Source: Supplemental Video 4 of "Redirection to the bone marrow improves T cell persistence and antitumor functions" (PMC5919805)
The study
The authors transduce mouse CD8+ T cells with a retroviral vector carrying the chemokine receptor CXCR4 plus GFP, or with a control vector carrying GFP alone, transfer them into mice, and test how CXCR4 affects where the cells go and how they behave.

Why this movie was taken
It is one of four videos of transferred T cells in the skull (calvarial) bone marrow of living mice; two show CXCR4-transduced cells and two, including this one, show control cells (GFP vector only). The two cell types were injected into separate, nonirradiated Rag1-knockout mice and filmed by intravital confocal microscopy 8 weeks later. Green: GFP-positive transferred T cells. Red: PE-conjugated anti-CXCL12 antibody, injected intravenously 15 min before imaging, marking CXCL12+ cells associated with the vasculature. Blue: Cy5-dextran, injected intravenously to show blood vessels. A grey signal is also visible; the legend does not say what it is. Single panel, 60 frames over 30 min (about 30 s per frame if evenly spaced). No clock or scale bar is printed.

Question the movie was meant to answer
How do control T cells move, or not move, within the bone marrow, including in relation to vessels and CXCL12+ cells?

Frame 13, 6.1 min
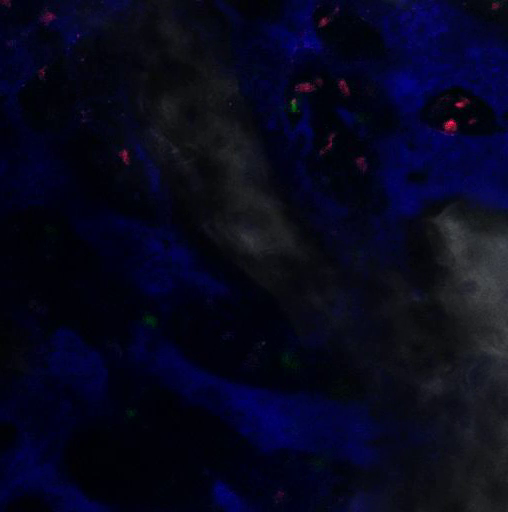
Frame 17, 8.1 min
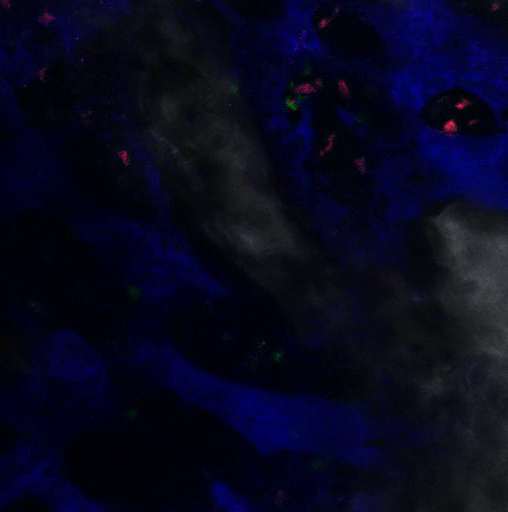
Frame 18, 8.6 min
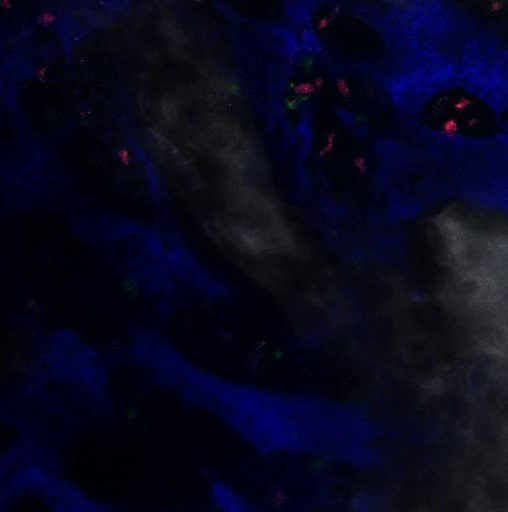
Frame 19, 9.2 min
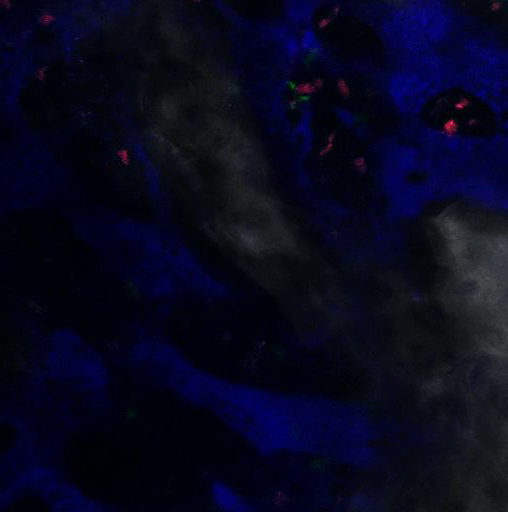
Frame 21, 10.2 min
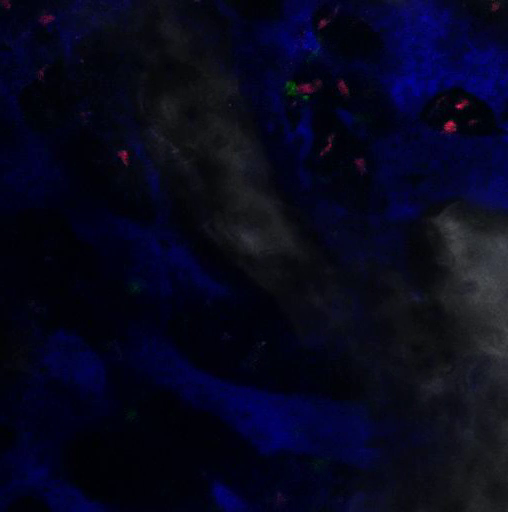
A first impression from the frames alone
A control T cell comes from a dextran-bearing space, stays about 14 min beside a CXCL12+ cell, then leaves toward dextran again. Seen: GFP first appears overlapping dextran outside the dark pocket. It moves in against CXCL12+ label, remodels there for many minutes, then turns outward and fades over dextran at 21-23 min. Known: lymphocytes can cross sinusoidal endothelium in both directions. Inference: this could be a round trip across the vessel wall (entry, perivascular stay, exit). It could equally be a crawl along the outer wall, with depth changes giving the overlap. A return to the vessel by a control cell would be a useful baseline for CXCR4-driven retention.

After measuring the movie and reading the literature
T cell scans a CXCL12+ vessel-side cell, leaves
One control T cell creeps in from the dim vessel-dye haze, works around a CXCL12-labelled cell for about 13 minutes, then slides off and out of focus; whether it ever crossed a vessel wall cannot be told from this movie, and the paper already says such brief scanning is common.

The question that matters, whether this T cell crossed a vessel wall, cannot be tested here: the movie has one plane and no endothelial label, and intravenous anti-CXCL12 marks endothelial and non-endothelial cells alike. A crossing is shown in 0 of 4 movies.

What is seen concerns one cell. It first shows as a dim patch over the dextran haze at frame 9. Within about 1.5 min it moves into a narrow, dextran-free slit beside a CXCL12-labelled cell, a slit visible before it arrives. It stretches, bends and forks with its edge within 8 pixels of the main red cell for frames 13-38 (12.7 min). From frame 40 it turns outward and dims. This is far above noise, and drift is about a pixel.

Three details change the story. First, a faint elongated remnant stays beside and partly over the dextran from frame 45 to the last frame, and is not a frozen compression block. A cell released into blood should be swept off; one that changed depth would look like this. That the remnant is the same cell is inferred. Second, another GFP object leaves the same pocket at frame 16, sits over bright dextran, meets the first at frames 29-32, and fades over dextran by frame 38. It could be another cell or a long process. Third, the dextran where the main cell fades is dim, and only about half of the cell lies over it.

A cell filling the lumen should displace dextran. Four windows stayed within one null SD, far from the roughly 30 levels expected for full displacement (arithmetic). Against my reading, all six bright frames lean towards displacement, and in 3 of the last 5 frames dextran under the remnant fell 6-7 levels more than around it, not tested against a null. A single crossing stays possible at 18%, a round trip at 6%. Wall-side crawling with a depth change is preferred at 65%.

By eye, each of the 3 other movies has at least one contact and departure beside CXCL12+ label, and Video 3 has one similar dim crawl. The paper says that control and CXCR4 cells 'transiently scan the surface of vasculature-associated CXCL12+ cells', and plots speed, arrest and static distance, not dwell or lumen side. CD8 T cells are known to crawl in skull marrow and recirculate; in lymph node venules, wall-side crawling lasts about 21 min. What remains new is one cell's timeline. A z-stack with labelled endothelium would settle its side.

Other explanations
Rival 1, round trip across the wall (entry, stay, exit): about 6%. Seen for it: first and last positions overlap dextran. Known: lymphocytes cross sinusoids. Against: 0 crossings demonstrated, dim dextran of uncertain side, no full dextran hole, remnant still parked at the end.
Rival 2, a single crossing (extravasation in frames 9-13 only, or intravasation after frame 42 only): about 18%. For: GFP lies fully over dextran in frames 9-10, then moves into a dextran-free slit over about 1.5 min; extra dextran loss under the late remnant in 3 of the last 5 frames. Against: a depth change alone gives the same dimming.
Rival 3, whole track intraluminal: about 5%. For: intravenous antibody labels endothelial cells too. Against: most of the stay is in dextran-poor pixels (mean 24-32).
Rival 4, two cells confused as one: about 5% for the main track. For: a second GFP object meets it in frames 29-32. Against: the main object is continuous on both sides of the meeting.
Noise, drift or bleaching as the whole story: under 1%.

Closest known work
Nearest: PMC5919805 (source, opened): the same scanning of vessel-associated CXCL12+ cells by control cells. Left as new: only this cell's timeline (12.7-13.7 min, n = 1) and its second GFP partner.
PMC4754413 (opened, passages): review stating that naive and memory CD8 T cells enter mouse skull marrow and constantly crawl in it, roll in marrow microvessels, respond to CXCL12 and recirculate with 'poorly defined kinetics', some possibly stopping over in niches. Same: crawling, stop-over. Differs: population-level, no followed round trip.
PMC9715433 (opened, passages): intravital z-stacks in lymph node venules; T cells cross endothelium in 1.5 ± 0.9 min, then crawl in a perivascular channel for 21 ± 18 min (wild type). Same: wall crawling on a similar timescale. Differs: lymph node, labelled endothelium, 3D tracking.
PMC6446728 (opened, passages): skull marrow imaging of leukaemia cells with Flk1-GFP endothelium and AMD3100. Same site and dextran; supplies the label missing here; differs in cell type.
PMC6581778 (search listing only): lymphocyte crossing of high endothelial venules.

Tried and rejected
Dextran-displacement test with shifted-mask null: no effect beyond noise in four windows; excludes full in-plane displacement by arithmetic only, has no real positive control, and frames 56-60 were left out of the null. Codec freezing of the remnant: rejected, since the region changes more than the frame average. Drift: rejected. Automatic tracking of all movies to count dextran-dark-dextran sequences: masks fragment where cells crowd and backgrounds are patchy, so no count was used. Micrometres: no scale bar, not attempted. CXCR4 versus control dwell time: not measured; Videos 1-2 are too crowded to follow contacts reliably.

